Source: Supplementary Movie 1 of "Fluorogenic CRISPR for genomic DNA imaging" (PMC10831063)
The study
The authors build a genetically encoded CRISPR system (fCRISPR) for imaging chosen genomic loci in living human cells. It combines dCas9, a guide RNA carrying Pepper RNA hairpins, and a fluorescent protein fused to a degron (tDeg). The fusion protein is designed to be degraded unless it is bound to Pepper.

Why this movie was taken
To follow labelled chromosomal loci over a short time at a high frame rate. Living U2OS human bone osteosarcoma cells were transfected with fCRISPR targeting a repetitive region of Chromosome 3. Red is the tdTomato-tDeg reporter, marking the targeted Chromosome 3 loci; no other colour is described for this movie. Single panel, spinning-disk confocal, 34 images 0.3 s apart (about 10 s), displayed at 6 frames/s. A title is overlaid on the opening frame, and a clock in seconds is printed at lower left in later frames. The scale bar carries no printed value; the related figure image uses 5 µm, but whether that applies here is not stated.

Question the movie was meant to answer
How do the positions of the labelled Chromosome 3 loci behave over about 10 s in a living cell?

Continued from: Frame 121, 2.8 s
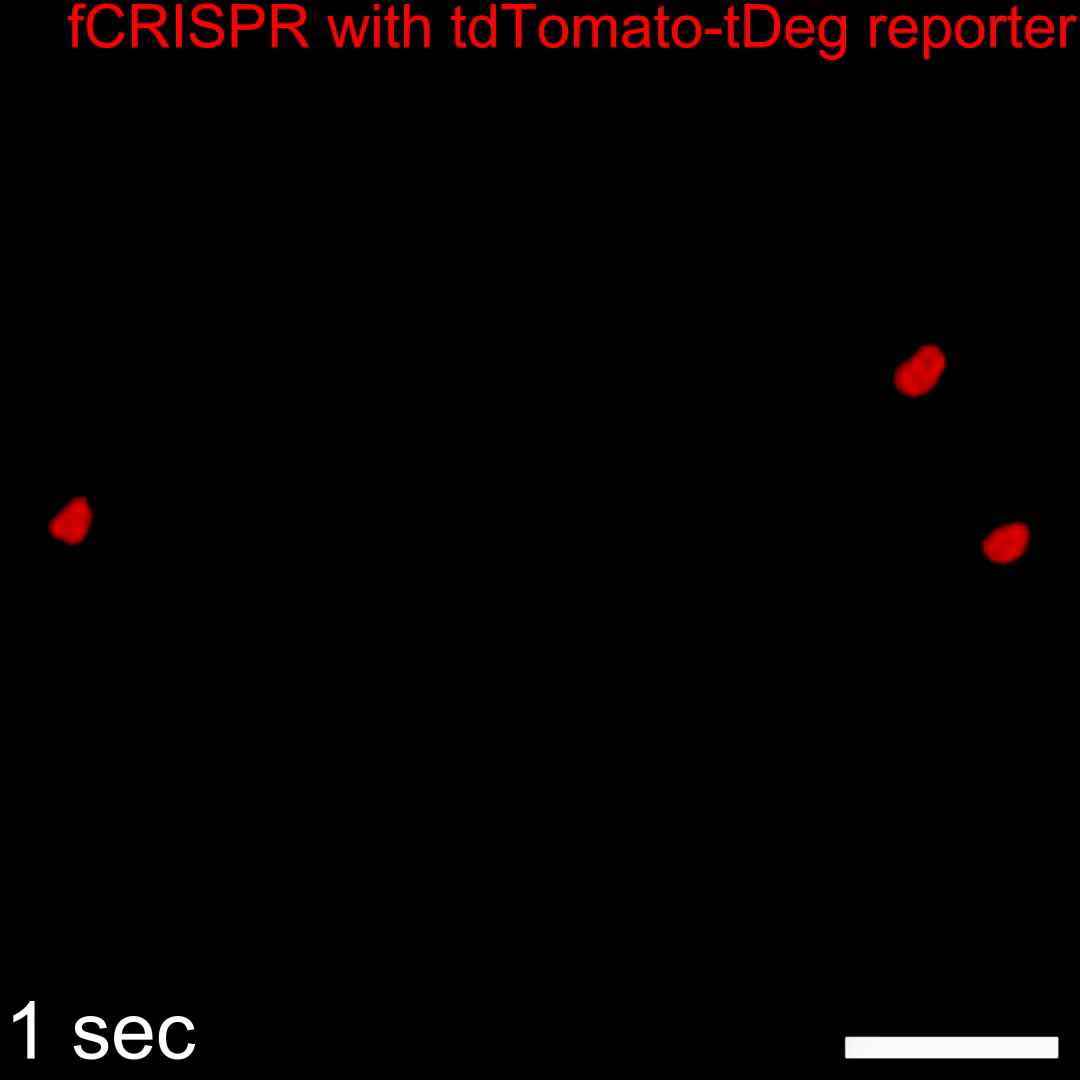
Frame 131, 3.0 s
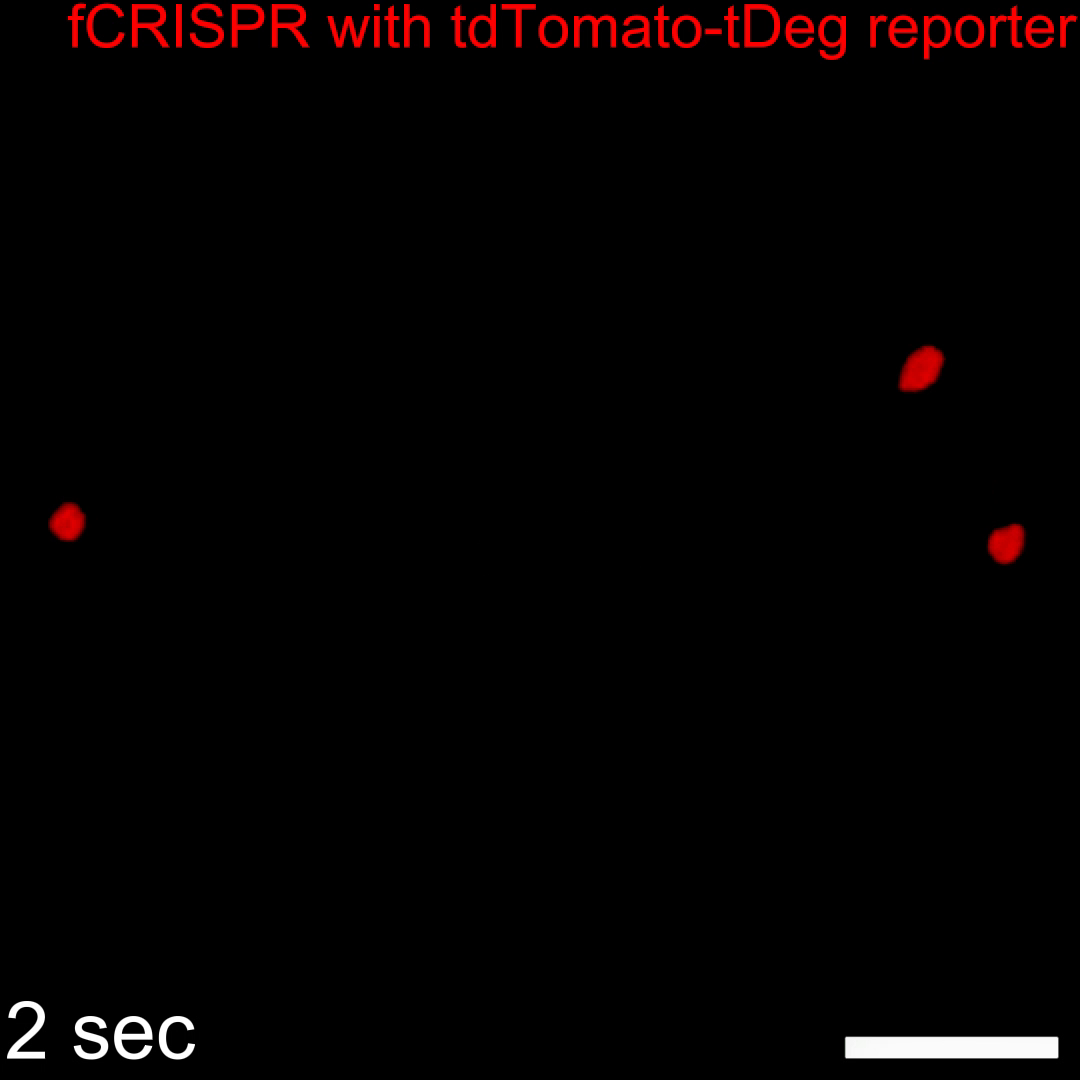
The Chromosome 3 loci stay in place over this step of probably 0.3 s, while the diagonal stretch they shared relaxes unevenly. The distant focus rounds up, the lower one becomes compact with a small notch, and only the upper one still clearly lies along the diagonal. So brief an alignment fits chance noise or slight shared motion during one exposure better than an ordered change in three separate repeat arrays. The centres of the upper and lower loci hardly move; the distant one's apparent shift comes from losing signal on the side facing the pair while its far edge stays put, so it is weak evidence of displacement.

All three foci shrink together, suggesting a shared influence such as focus or illumination; proteasomal loss of reporter would be too fast here, and earlier shrinkage reversed. The upper focus has lost its waist, so my earlier leaning toward a real two-part structure was premature.

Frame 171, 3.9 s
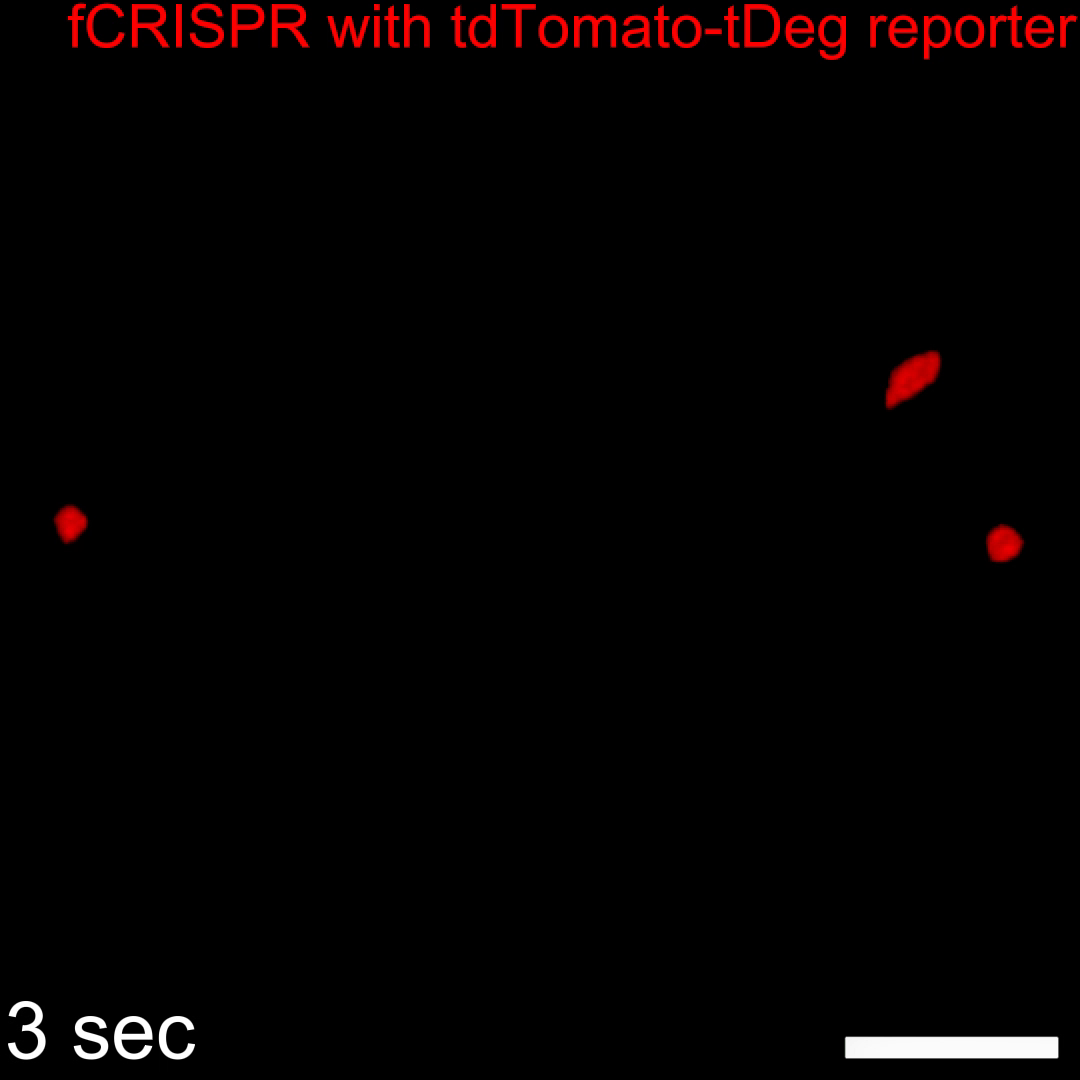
The Chromosome 3 loci stay confined to their own neighbourhoods over roughly another second, but their shapes now change at different times. The lower locus stretches diagonally, flattens, then rounds up, while the upper one first becomes compact and then lengthens into a spindle as the other two stay compact. Nuclear or stage motion should smear all three at once, so it cannot easily explain this spindle.

The upper locus keeps its end farther from the distant locus nearly fixed while its opposite end grows outward over two successive acquisitions, so its centre shift is mostly one-sided extension. Its return to much the same diagonal modestly revives the idea of an extended repeat array, or poorly resolved sister loci, that intermittently swings into focus. However, the lower locus briefly shared that axis, so optical bias or noise remains possible.

The distant locus's small shift toward the pair is mainly loss of its trailing edge. The shared shrinkage I noted earlier has not continued, since the upper focus is now longer.

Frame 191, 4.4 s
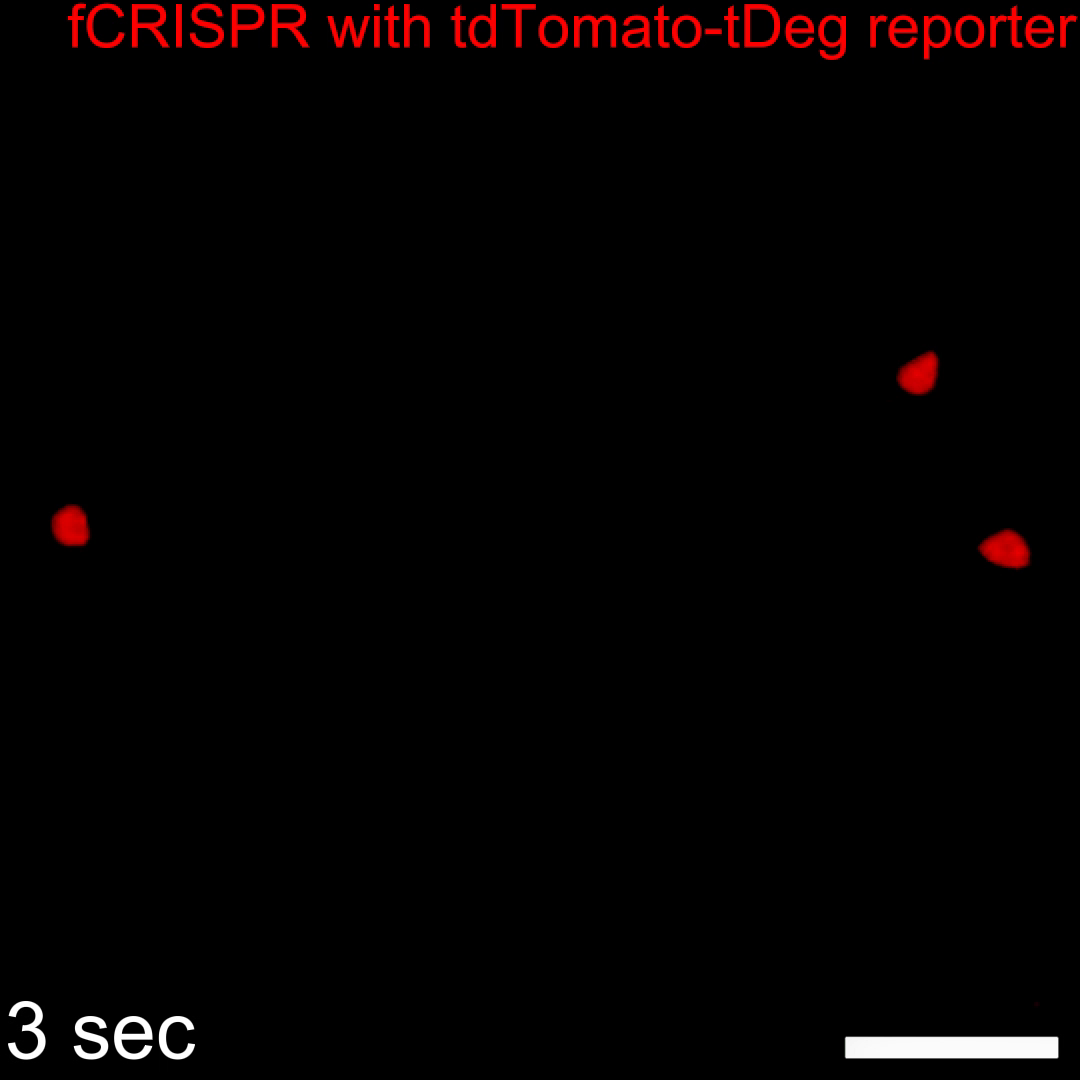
The upper Chromosome 3 locus loses its spindle shape in a single step of probably 0.3 s, the first of two in this interval, and the loss is very uneven. The end that had grown toward the distant locus retreats by about 0.5 µm if the scale bar is 5 µm, more than interphase loci in other cells usually move in this time, while the opposite end retreats less than half as far. A faint tail dropping below the display cutoff, or tilting out of focus, is therefore more likely than array recoil, which weakens the extended-array reading I revived. In the second step the compact locus shifts roughly 0.14 µm away from the distant one, with its trailing edge moving more than its leading edge, so local jitter and outline change are mixed.

The lower locus stays compact, then widens in both directions sideways as its upper and lower edges move together by about an eighth of its width away from the upper locus. This is probably a small real displacement. The distant locus broadens slightly but stays nearly centred, so confined, separate jitter still fits better than shared nuclear movement.

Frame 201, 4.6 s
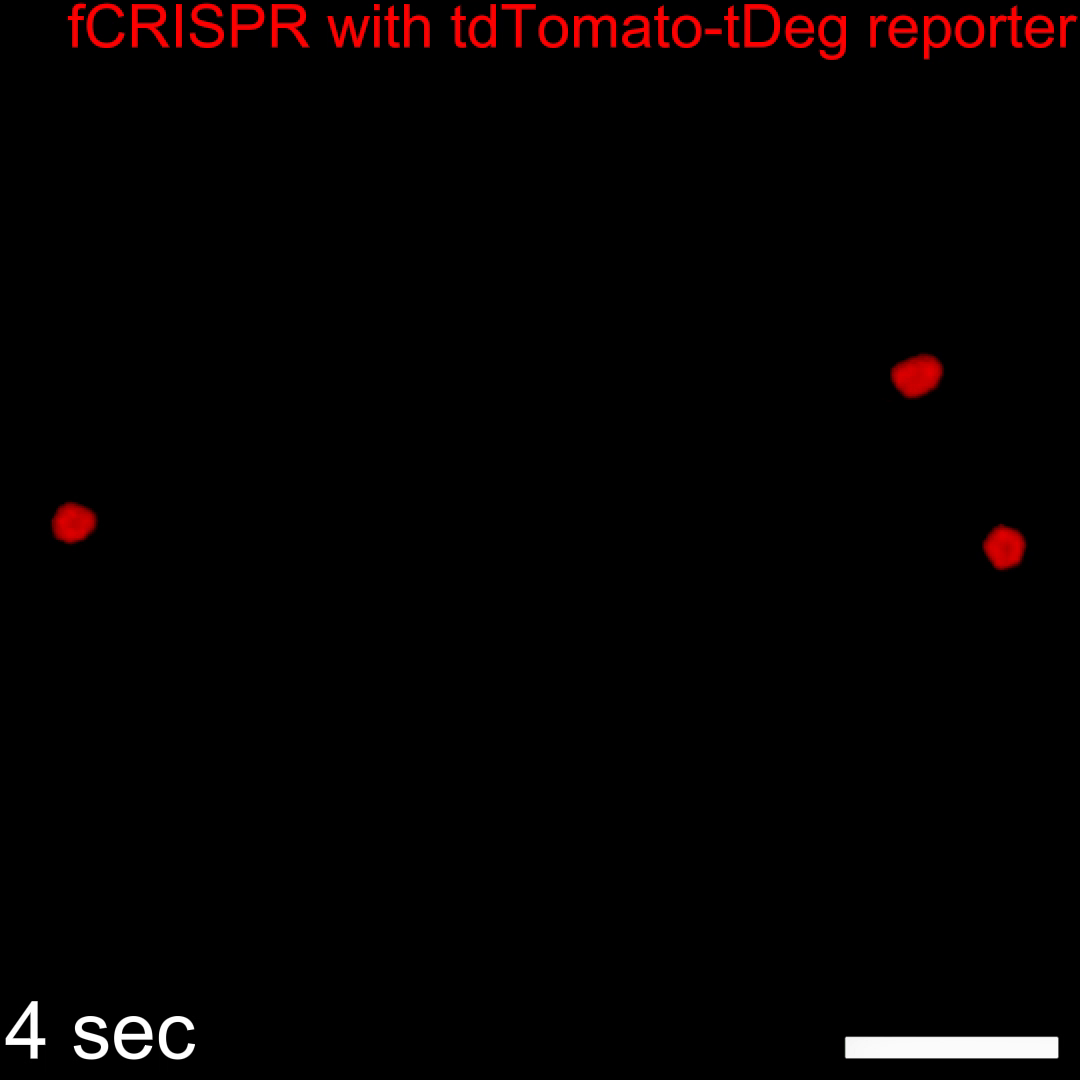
The paired Chromosome 3 loci stay almost centred through what is probably one 0.3 s step, while their outlines change in opposite ways, as if both are held by the surrounding chromatin. The upper focus broadens at both sides, whereas the lower one loses its sideways stretch from both ends and becomes compact. If the scale bar is 5 µm, their centres move only about 60–70 nm, within reach of constrained chromatin jitter but also of measurement error. The lower locus keeps only about half of its recent displacement away from the upper one, and its two edges now spread apart, so this is only modest support for a real move.

The distant focus extends mainly toward the pair while its far edge stays fixed, so little of its apparent shift need be travel. These dissimilar changes again argue against the whole nucleus moving. The upper focus's quick recovery of width favours noise, focus or brief array flexing over reporter loss.

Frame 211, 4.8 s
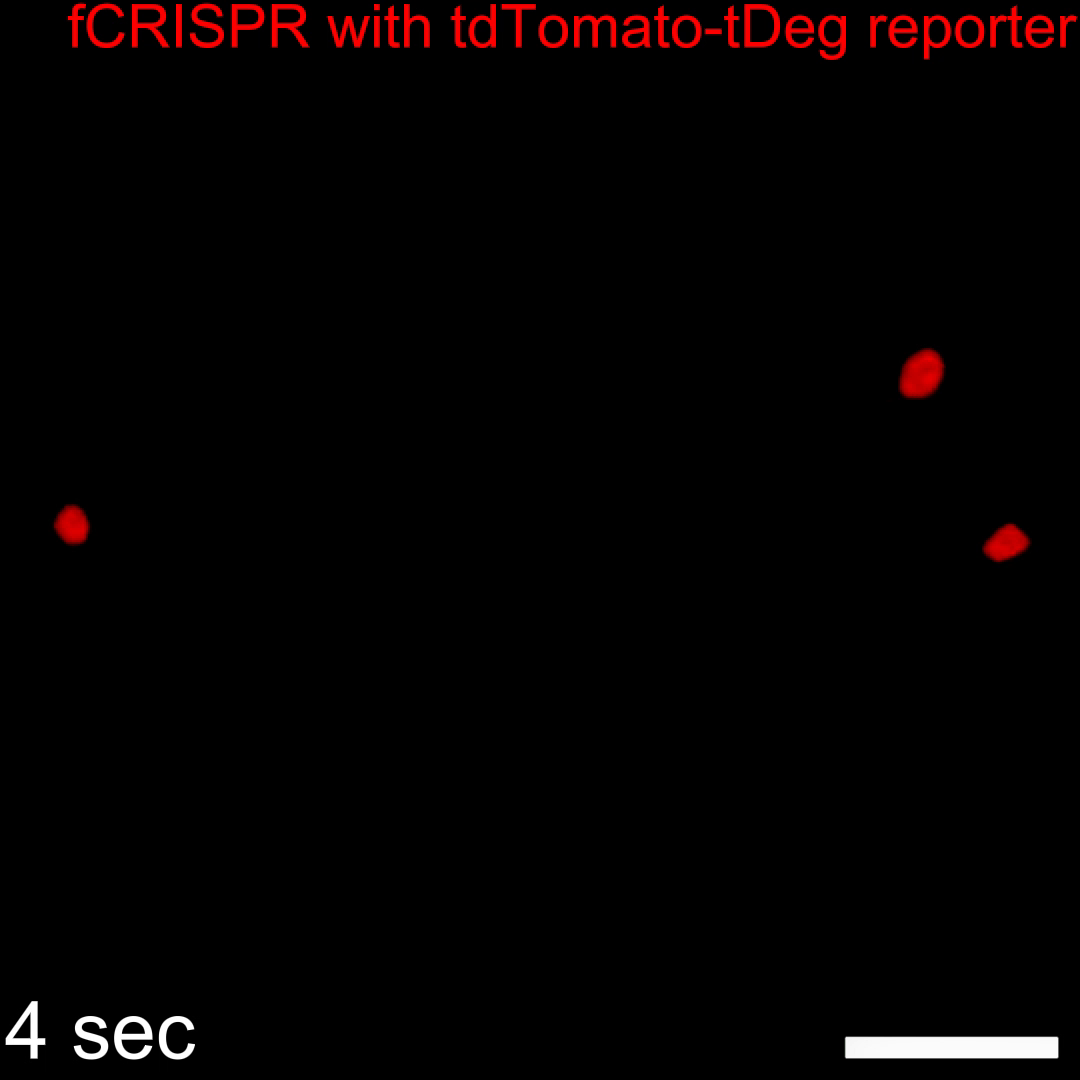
The Chromosome 3 loci stay tethered in their own neighbourhoods over what is probably another 0.3 s step, with most of the change in their outlines rather than their positions. The upper locus loses its side facing the distant locus and lengthens at its top, so its oval swings to a steeper axis while its other two edges barely move. The repeat array could be turning or flexing, but uneven signal near the display cutoff would look the same.

The lower locus flattens along a shallower diagonal mainly because signal disappears from its edge away from the upper locus. That undoes most of its recent displacement, so the move I called probably real is now better read as local jitter or an outline effect.

The distant locus loses the extension toward the pair gained one step earlier and does not share the pair's diagonal, which again argues against smearing by nuclear or stage motion. Such quick reversal also doesn't fit lasting reporter gain or loss.

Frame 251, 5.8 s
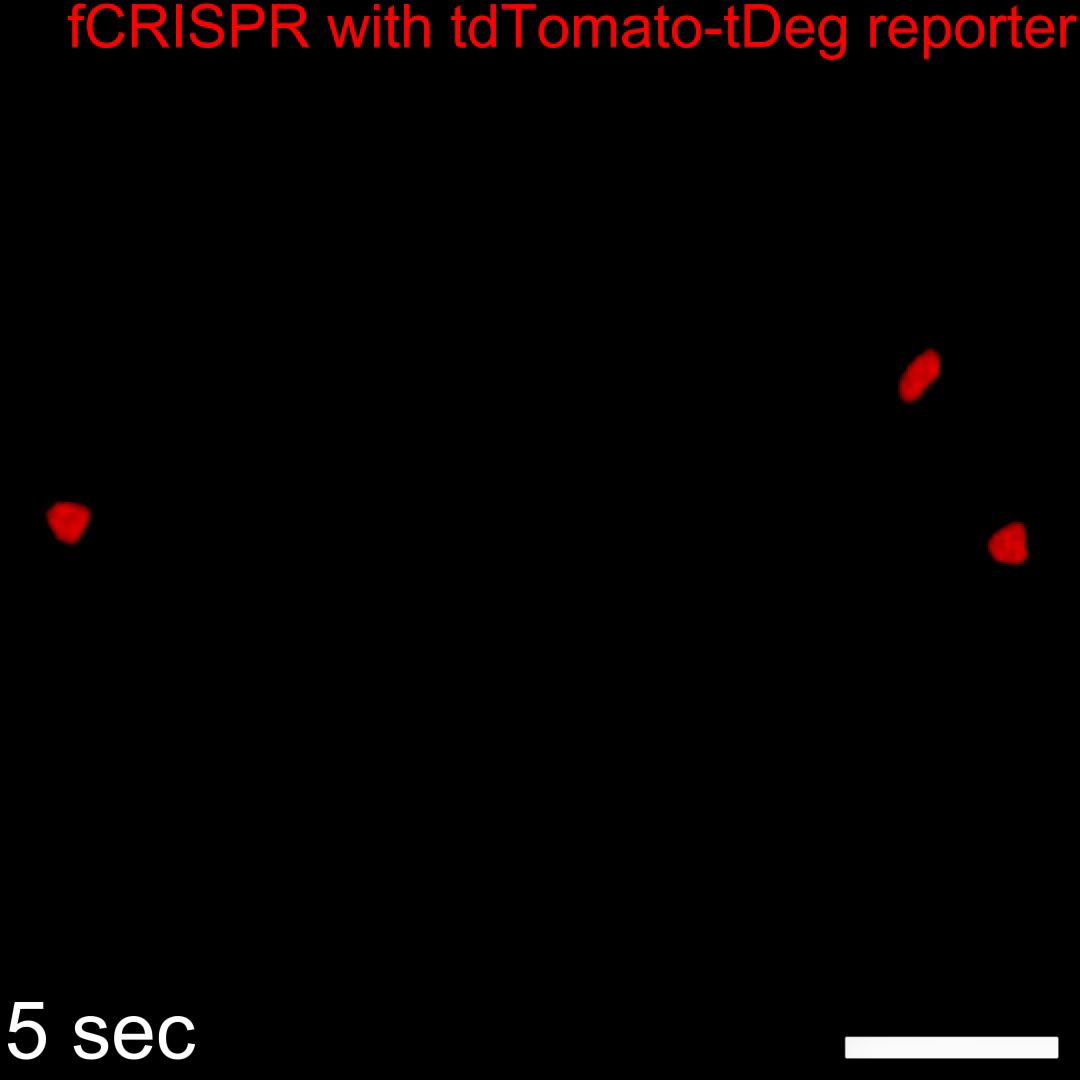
About halfway through the recording, the Chromosome 3 loci still fluctuate around nearly the same positions, as expected for chromatin held by its own polymer and its crowded surroundings. The upper locus shifts sideways by about a seventh of its length, with both side edges moving together, then returns within what is probably one 0.3 s step. The lower locus drifts slightly the same way but does not return in step with it, which argues against the nucleus simply carrying both.

The upper focus rounds up, then lengthens again along its familiar diagonal and thins from both flanks, while its neighbours end roughly triangular. This recurring axis makes a real elongated array, or poorly resolved sister loci, somewhat more plausible than I allowed when its spindle vanished. However, the lower focus also leaned that way briefly, so optical bias remains possible. The distant locus mostly gains signal on its side away from the pair, so it has hardly travelled. Foci both shrink and regrow, giving no sign of lasting reporter loss.

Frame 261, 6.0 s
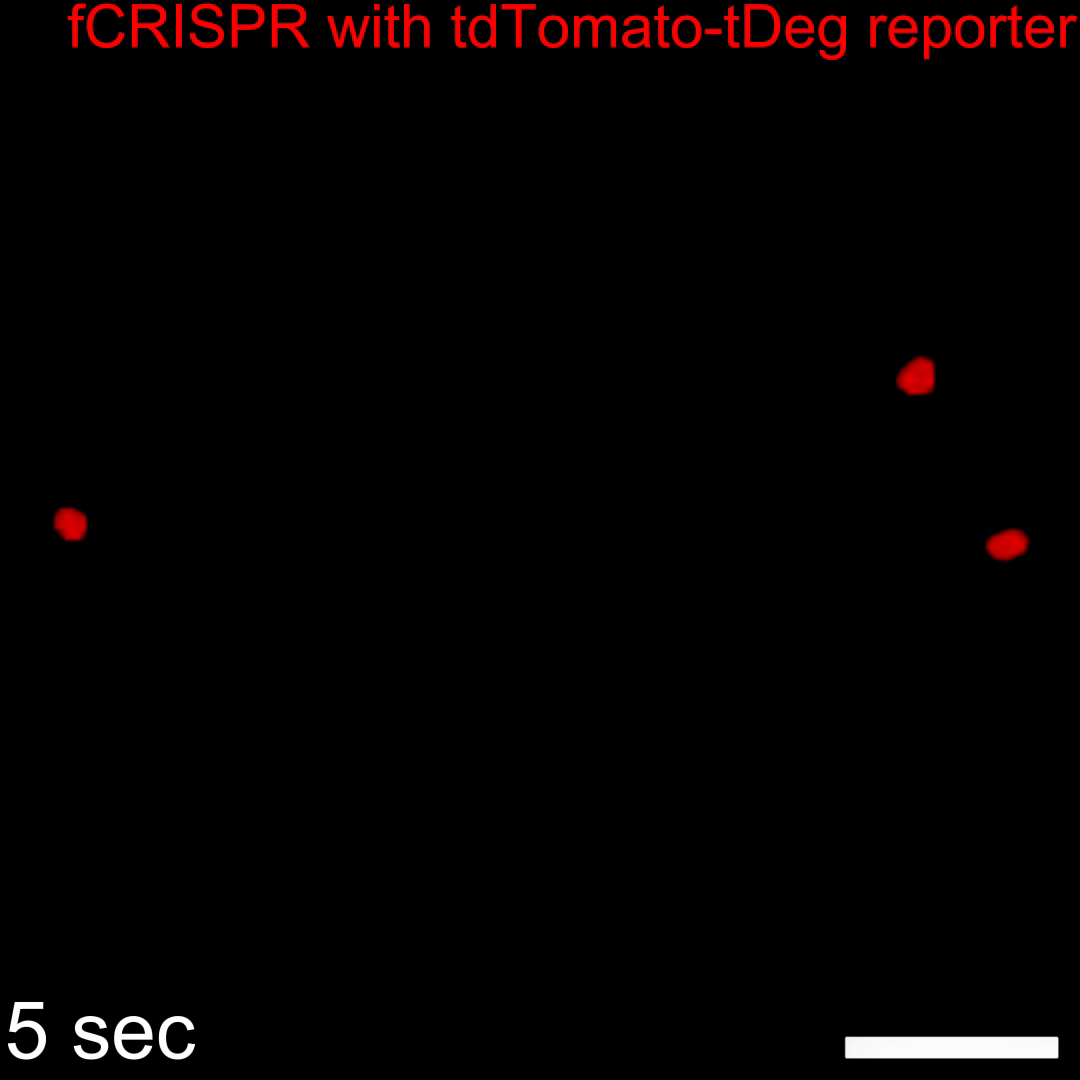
The Chromosome 3 loci stay near their previous centres over what is probably one 0.3 s step, as expected for tethered chromatin, while their outlines change in three different ways. The upper locus loses both ends of its diagonal oval and fills out toward its lower neighbour, becoming compact. If the scale bar is 5 µm, its centre moves roughly 65 nm, mainly toward the distant locus, the lower one about 50 nm and the distant one about 80 nm, so measurement error could account for much of this.

A repeat array tilting toward the optical axis could shorten at both ends like this, but so could dim ends falling below the display cutoff. The recurring diagonal therefore still doesn't establish a lasting elongated structure.

The distant focus shrinks from every side, most of all from the side away from the pair, so its apparent shift is largely loss of outline. This suggests slight defocus or signal fluctuation rather than a directed move. The lower one loses its top and bottom, becoming a sideways oval. These dissimilar changes again don't suggest that one nuclear movement is smearing all three.

